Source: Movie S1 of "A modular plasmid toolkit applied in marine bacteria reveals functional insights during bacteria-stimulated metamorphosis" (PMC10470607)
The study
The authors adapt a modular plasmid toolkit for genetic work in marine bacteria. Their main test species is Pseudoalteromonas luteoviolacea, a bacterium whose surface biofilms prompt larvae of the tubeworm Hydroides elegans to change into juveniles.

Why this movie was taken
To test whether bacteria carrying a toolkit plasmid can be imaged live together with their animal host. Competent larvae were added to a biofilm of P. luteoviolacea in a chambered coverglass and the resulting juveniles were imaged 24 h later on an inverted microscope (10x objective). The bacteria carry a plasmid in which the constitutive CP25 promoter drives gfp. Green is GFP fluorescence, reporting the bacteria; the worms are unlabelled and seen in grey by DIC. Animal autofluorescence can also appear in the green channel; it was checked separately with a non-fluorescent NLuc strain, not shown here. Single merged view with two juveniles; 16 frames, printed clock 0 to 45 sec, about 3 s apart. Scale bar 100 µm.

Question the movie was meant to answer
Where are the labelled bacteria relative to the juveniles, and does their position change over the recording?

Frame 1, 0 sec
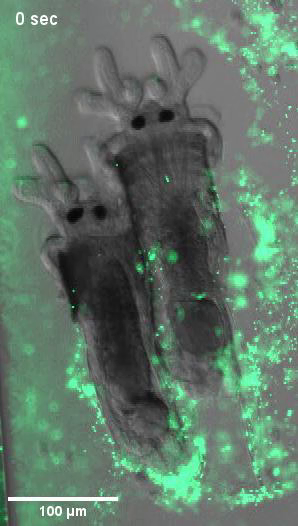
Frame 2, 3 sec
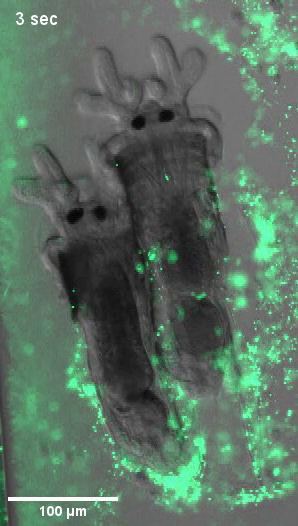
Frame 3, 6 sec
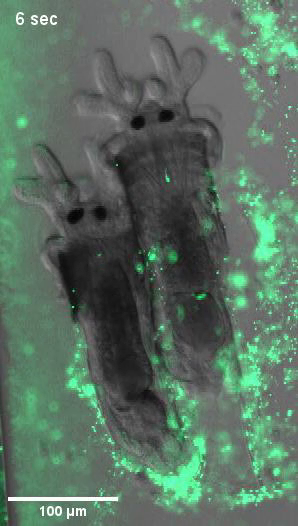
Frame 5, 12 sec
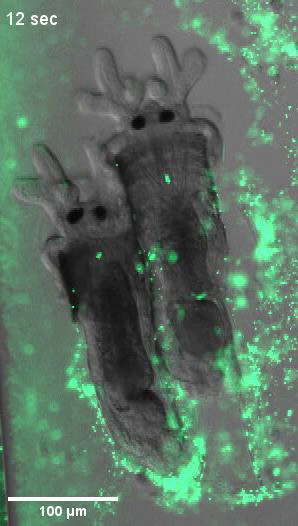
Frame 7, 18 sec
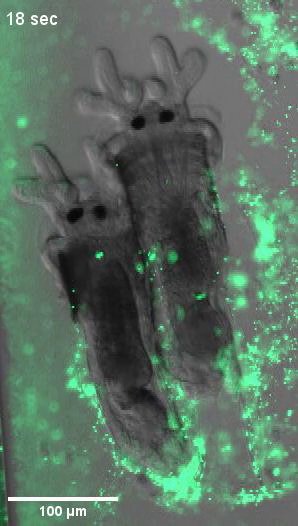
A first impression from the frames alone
A juvenile appears to take labelled bacteria in discrete batches: slow filling, rearward stretch, sudden emptying, twice. Seen: a midline labelled spot grows to 12 s, elongates along the body axis at 15 s and almost vanishes by 18 s. It regrows from 21 s, elongates again at 39 s and is gone by 42 s. Collar, eyespots and nearby clusters stay put and bright. Inference: bacteria collect against a closed constriction in the foregut, which then opens and passes them rearward. The repeated order (grow, stretch rearward, vanish) makes bleaching, fixed autofluorescence or random defocus poor explanations. It would be a direct view of the metamorphosis-inducing bacterium becoming food for the new juvenile, which goes beyond the imaging test described in the background. Depth is unknown and only one full interval was recorded.

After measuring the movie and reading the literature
Young tubeworms swallow glowing bacteria in batches
In both newly changed tubeworms in this movie, a glowing spot builds up in the throat region over roughly 20 seconds and then disappears within about 3 seconds, which the authors already describe as the worms eating the bacteria.

After metamorphosis a tubeworm must start to feed, and the nearest food is the biofilm that triggered the change. Here two juveniles sit among labelled Pseudoalteromonas, each with a small green spot on the midline behind the collar.

Four tests that the reading needs cannot be run: the depth of the spot, the same time course with unlabelled bacteria, inert beads, and faster imaging. Three tests gave nothing: no signal was found travelling behind either spot, no distinct contraction appears in DIC when a spot vanishes, and the left animal shows no stretch.

What is seen is still clear. The right spot, present from the start, brightens unevenly to 12 s, stretches rearward at 15 s and is essentially gone at 18 s; it rebuilds, stretches at 39 s and is gone at 42 s. Its length/width ratio is 1.99 and 1.91 in those two frames and at most 1.53 in the other right-hand frames; the front edge stays and the rear edge advances about 4 µm. The left spot, missed by the first reader, builds from 6 to 27 s and is absent at 30 s. That makes 3 of 3 abrupt losses in 2 of 2 animals, 2 of 3 preceded by a stretch. Of 107 other bright peaks none falls by more than 0.24 of its maximum in one frame; the spots fall by 0.65, 0.65 and 1.00. At 2 of the 3 losses the neighbour's spot was still brightening, so lamp or stage focus is not the cause.

Intermittent swallowing of gathered bacteria is the best explanation, at about 0.85. A clump leaving the focal plane is the main rival; it explains the left loss better than the right ones. The site in the lumen, the rearward destination and the opening of a constriction are inferred. The movie shows the start of a rearward movement, not delivery to the gut. Part of the second right-hand signal already leaves a tight disc during the stretch, as expected of spreading or of early loss.

The finding is not new. The text and the movie legend say that bacteria collect in the pharynx and then move in a peristaltic fashion toward the gut. Fig. 3C shows both spots and the NLuc still in Fig. 3D has none. Related foregut mechanics are described in the annelid Platynereis, and filling-emptying swallowing in Drosophila. What is left is timing: a 24 s interval seen once, filling over about 15-24 s, loss within 3 s, and two neighbours out of phase. It is useful for planning a longer recording, but no more.

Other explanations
1. A persistent clump moving in and out of focus: about 0.08. For: one focal plane, and onward transport never seen. Against: loss also in a wide unthresholded disc; 2 of 3 losses follow a one-sided rearward stretch; the two animals are out of phase; 107 other peaks stay steady. The left loss, without a stretch, excludes it less well.
2. Bacteria gathered and then rejected forward or sideways: about 0.05. For: destination unseen. Against: rear edge advances and front edge stays in 2 of 2 right-hand stretches; the left direction is unknown.
3. Pulsing autofluorescence or bleaching: about 0.01. Against: recovery of the right spot, NLuc still; that still is one time point of other animals.
4. Display, compression or repeated-frame artefact: below 0.01.

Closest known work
Nearest: the source, PMC10470607 (opened): same movie, same event, same interpretation. Left as new: only the timing and the out-of-phase second animal.
PMC4307165 (opened): Platynereis postlarvae, regularly contracting foregut-midgut sphincter, pharynx extensions, fluorescent algae eaten; same kind of foregut mechanics, different annelid and food, no batch filling with bacteria in the passages read.
PMC11616994 (opened): Drosophila swallowing as a filling-emptying cycle of the cibarium; same logic, an insect, liquid food, much faster.
PMC6499512 (opened): C. elegans, about 14% of pumps followed by isthmus peristalsis, 31/min; intermittent transport, faster, other phylum.
PMC11796346 (opened by keyword): later Hydroides/P. luteoviolacea paper; no ingestion passage found.
Gosselin et al. (cited in the source, not opened): Hydroides feeding on bacteria as sole food.

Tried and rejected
Wrong spot coordinates in a check, redone in a check. Low-threshold tail extent (y191) dropped because it also occurs in non-stretched frames and replaced by shape at 40% of peak. Search for an onward bolus: none. A blip near y305-318 on the right-hand kymograph at 15 s did not clearly recur at 39 s; not used. DIC change at the moments of loss: within ordinary variation (right foregut 1.74 and 1.44 against 0.97-1.68 at other later steps; left 1.80 against a maximum of 2.17; first step excluded). Literature searches gave no closer paper on batch ingestion of bacteria by a serpulid.

